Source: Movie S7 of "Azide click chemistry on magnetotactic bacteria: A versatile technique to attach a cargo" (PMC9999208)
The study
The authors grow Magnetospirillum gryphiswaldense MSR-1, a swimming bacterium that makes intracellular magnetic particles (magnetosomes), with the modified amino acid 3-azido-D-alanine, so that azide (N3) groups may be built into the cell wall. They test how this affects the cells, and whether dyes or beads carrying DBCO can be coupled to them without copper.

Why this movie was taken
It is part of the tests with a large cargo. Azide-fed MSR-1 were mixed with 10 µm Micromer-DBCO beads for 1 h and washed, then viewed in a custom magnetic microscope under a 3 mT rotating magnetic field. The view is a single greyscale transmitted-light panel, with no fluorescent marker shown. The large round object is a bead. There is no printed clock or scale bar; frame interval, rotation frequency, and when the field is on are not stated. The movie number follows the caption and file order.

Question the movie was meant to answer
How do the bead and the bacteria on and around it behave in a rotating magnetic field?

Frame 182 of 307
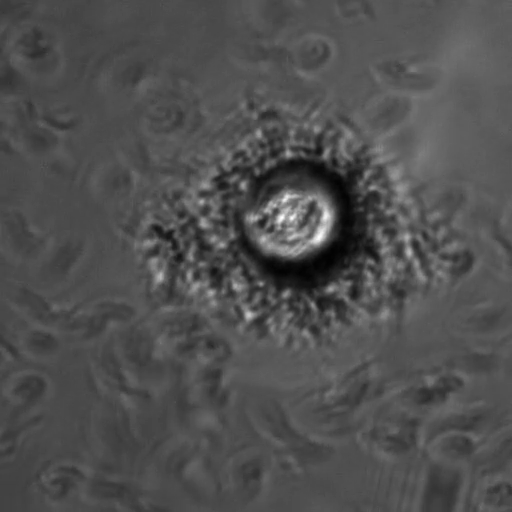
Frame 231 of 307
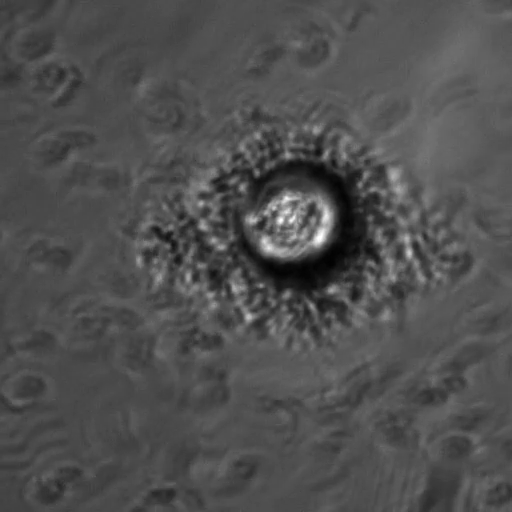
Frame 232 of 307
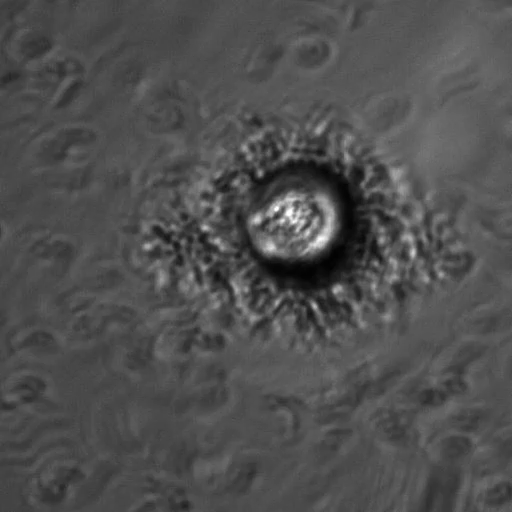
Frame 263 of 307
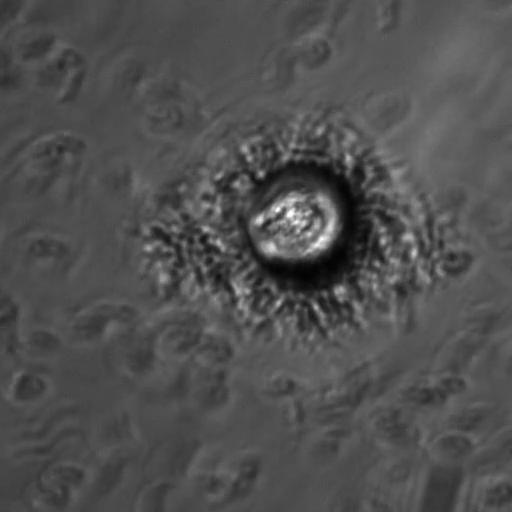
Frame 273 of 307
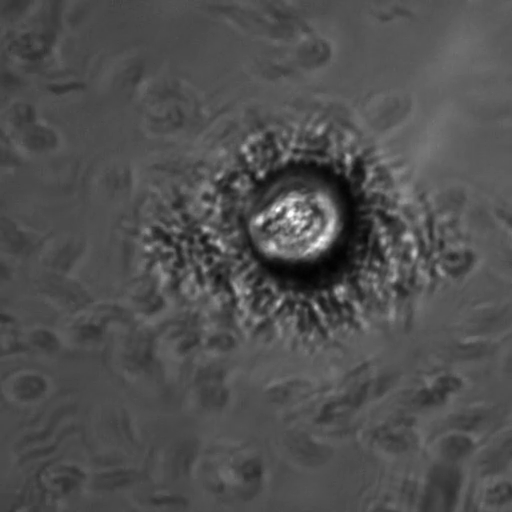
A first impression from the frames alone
Bead and bacterial coat make one small jump together, then hold at once in a new pose. Seen: after about 228 nearly motionless frames the bead shifts by about half a micrometre (earlier notes), the coat pattern changes on every side, and fixed spots elsewhere stay put. The kymograph shows one abrupt step with flat bands before and after, with no recoil and no obvious extra wobble later. Inference: a few contacts gave way and the mass re-seated on others that hold about as stiffly, like stick-slip of a multi-contact adhesion. Magnetic torque working a contact loose, a push from a swimmer or an outside knock would all fit. There is only one event, and an image refresh at frame 232 sharpens the apparent step.

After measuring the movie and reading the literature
A "fixed" bacteria-coated bead slips in small steps
One bead covered in magnetic bacteria, reported as stuck and unresponsive in a turning magnetic field, slipped about half a micrometre once while its coat turned almost one degree, in the field's sense; whether the field caused it is untested.

What cannot be tested comes first: there is one large slip, on one bead, and no long recording with the field off or reversed, so its cause is open.

The movie was meant to show that a 10 um cargo covered with azide-labelled magnetic bacteria does not answer a rotating field because it has settled and stuck to the glass. For most of the movie that is what one sees. At frames 231-234, however, bead and coat shift. The change is about twelve times the usual level in the bead and small in the far background. The bead moves 5 px, about half a micrometre, and 16 of 16 coat patches fit one near-rigid move with a 0.84 degree counter-clockwise turn. Of ten well-matched fixed spots eight do not move and two move about a pixel, not together. Free cells keep turning without a break. A stage step, refocus or splice is therefore unlikely. The image refresh at 232 is present, but the refreshed frame shows the cluster part-way.

'One jump, moving together, then held at once' is too neat. A smaller step of 0.13 degrees occurs at frame 107, and after the jump the coat creeps a further 0.26 degrees while its position holds; all six sub-regions agree. The bead interior does not show the coat's turn, and the pattern match afterwards is imperfect. Some roll or tilt is likely.

Giving way of some contacts and re-seating on others is the best explanation, but the contacts are not seen. Free cells turn counter-clockwise once per 30 frames, and both steps and the net creep have that sense. In Movie S6, the same bead without the rotating-field signal, the coat makes no step or drift of that size. That hints at the field. Against it: two steps of equal sign mean little, counter-clockwise blocks are about as common in S6 (5 of 9), the steps share no field phase, and a fixed moment gives no mean torque over a turn. Activity at the coat rim was raised just before the jump, though no collision is visible.

The paper does not report the slip: Fig. 5 has stills only and the supplement covers U-turns. Detachment and re-attachment of many contacts is known for single bacteria on glass (PMC5491521). This is a new instance of a familiar behaviour and a mild exception to 'no motion', worth testing with the field reversed.

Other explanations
1. Stage, camera or focus step: ~2%; fixed spots and far field do not shift. 
2. Splice or dropped frames: ~3%; field phase continuous and sharp frame 232 intermediate. 
3. Codec artefact only: ~1%; sharpness spike exists but the new pose lasts 75 frames. 
4. Same slip, not field-driven (thermal creep of contacts, swimmer push, a tap): ~45%. Rim activity in frames 225-228 was 21-26 against a 95th percentile of 18, and 30 at 231 as the jump starts; on looking, small cells move near the right rim and upper edge but no collision is seen. Not excluded. 
5. Roll or tilt as part of the slip: compatible, probably present; bead moves ~1 px more than coat, dark-ring weight falls 6%, imperfect pattern match.

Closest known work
Nearest: PMC5491521 (opened, passages): bacteria on glass held by many reversible tethers that detach and re-attach, with nanoscale displacement and no loss of the cell. Same: adhesion by many contacts that rearrange. Differs: single cocci, thermal motion, amplitudes under 250 nm, no bead, no magnetic load. Left as new: one ~0.5 um slip with a ~0.8 deg turn of a bead-and-bacteria cluster in a rotating field. 
PMC9999208 (source, opened): same bead, called unresponsive. 
PMC5472611 (opened, passages): single MSR-1 moment 2.4e-16 A m2, so ~7e-19 N m per cell at 3 mT (my arithmetic); free cells. 
PMC10924878 (opened, passages): magnetotactic bacteria as torque actuators in rotating fields; no adhered bead in the passages read. 
PMC9365388 (opened, passages): wall against magnetic torque in swimming cells. 
PMC2787012, PMC10719317 (search abstracts only): bond-tethered microsphere in shear; frictional slip sequences.

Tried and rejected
Field-locked wobble of the whole cluster: coat dy has lines at one and two cycles per turn (0.12, 0.14 px), but fixed spots share the motion (r 0.62), so not separable from vibration. 
A bead 'rotation' signal that switches with the field before frame ~100 and after ~180: mainly a bright crescent at the lower bead rim (PC1, r -0.94), not a turn of the bead. 
Common field phase: 107 and 232 are ~4.2 turns apart; n = 2. 
My earlier '78% and 95% counter-clockwise' used overlapping windows and is dropped; the block count does not separate S7 (5 of 6; post 1 of 1) from S6 (5 of 9), only the size of the drift does. 
S6->S7 pose change as field evidence: dropped, handling possible; fixed spots moved 0-3 px and one 7 px between those movies. 
Ten searches found no bead slip of this kind; open-access titles and abstracts only.

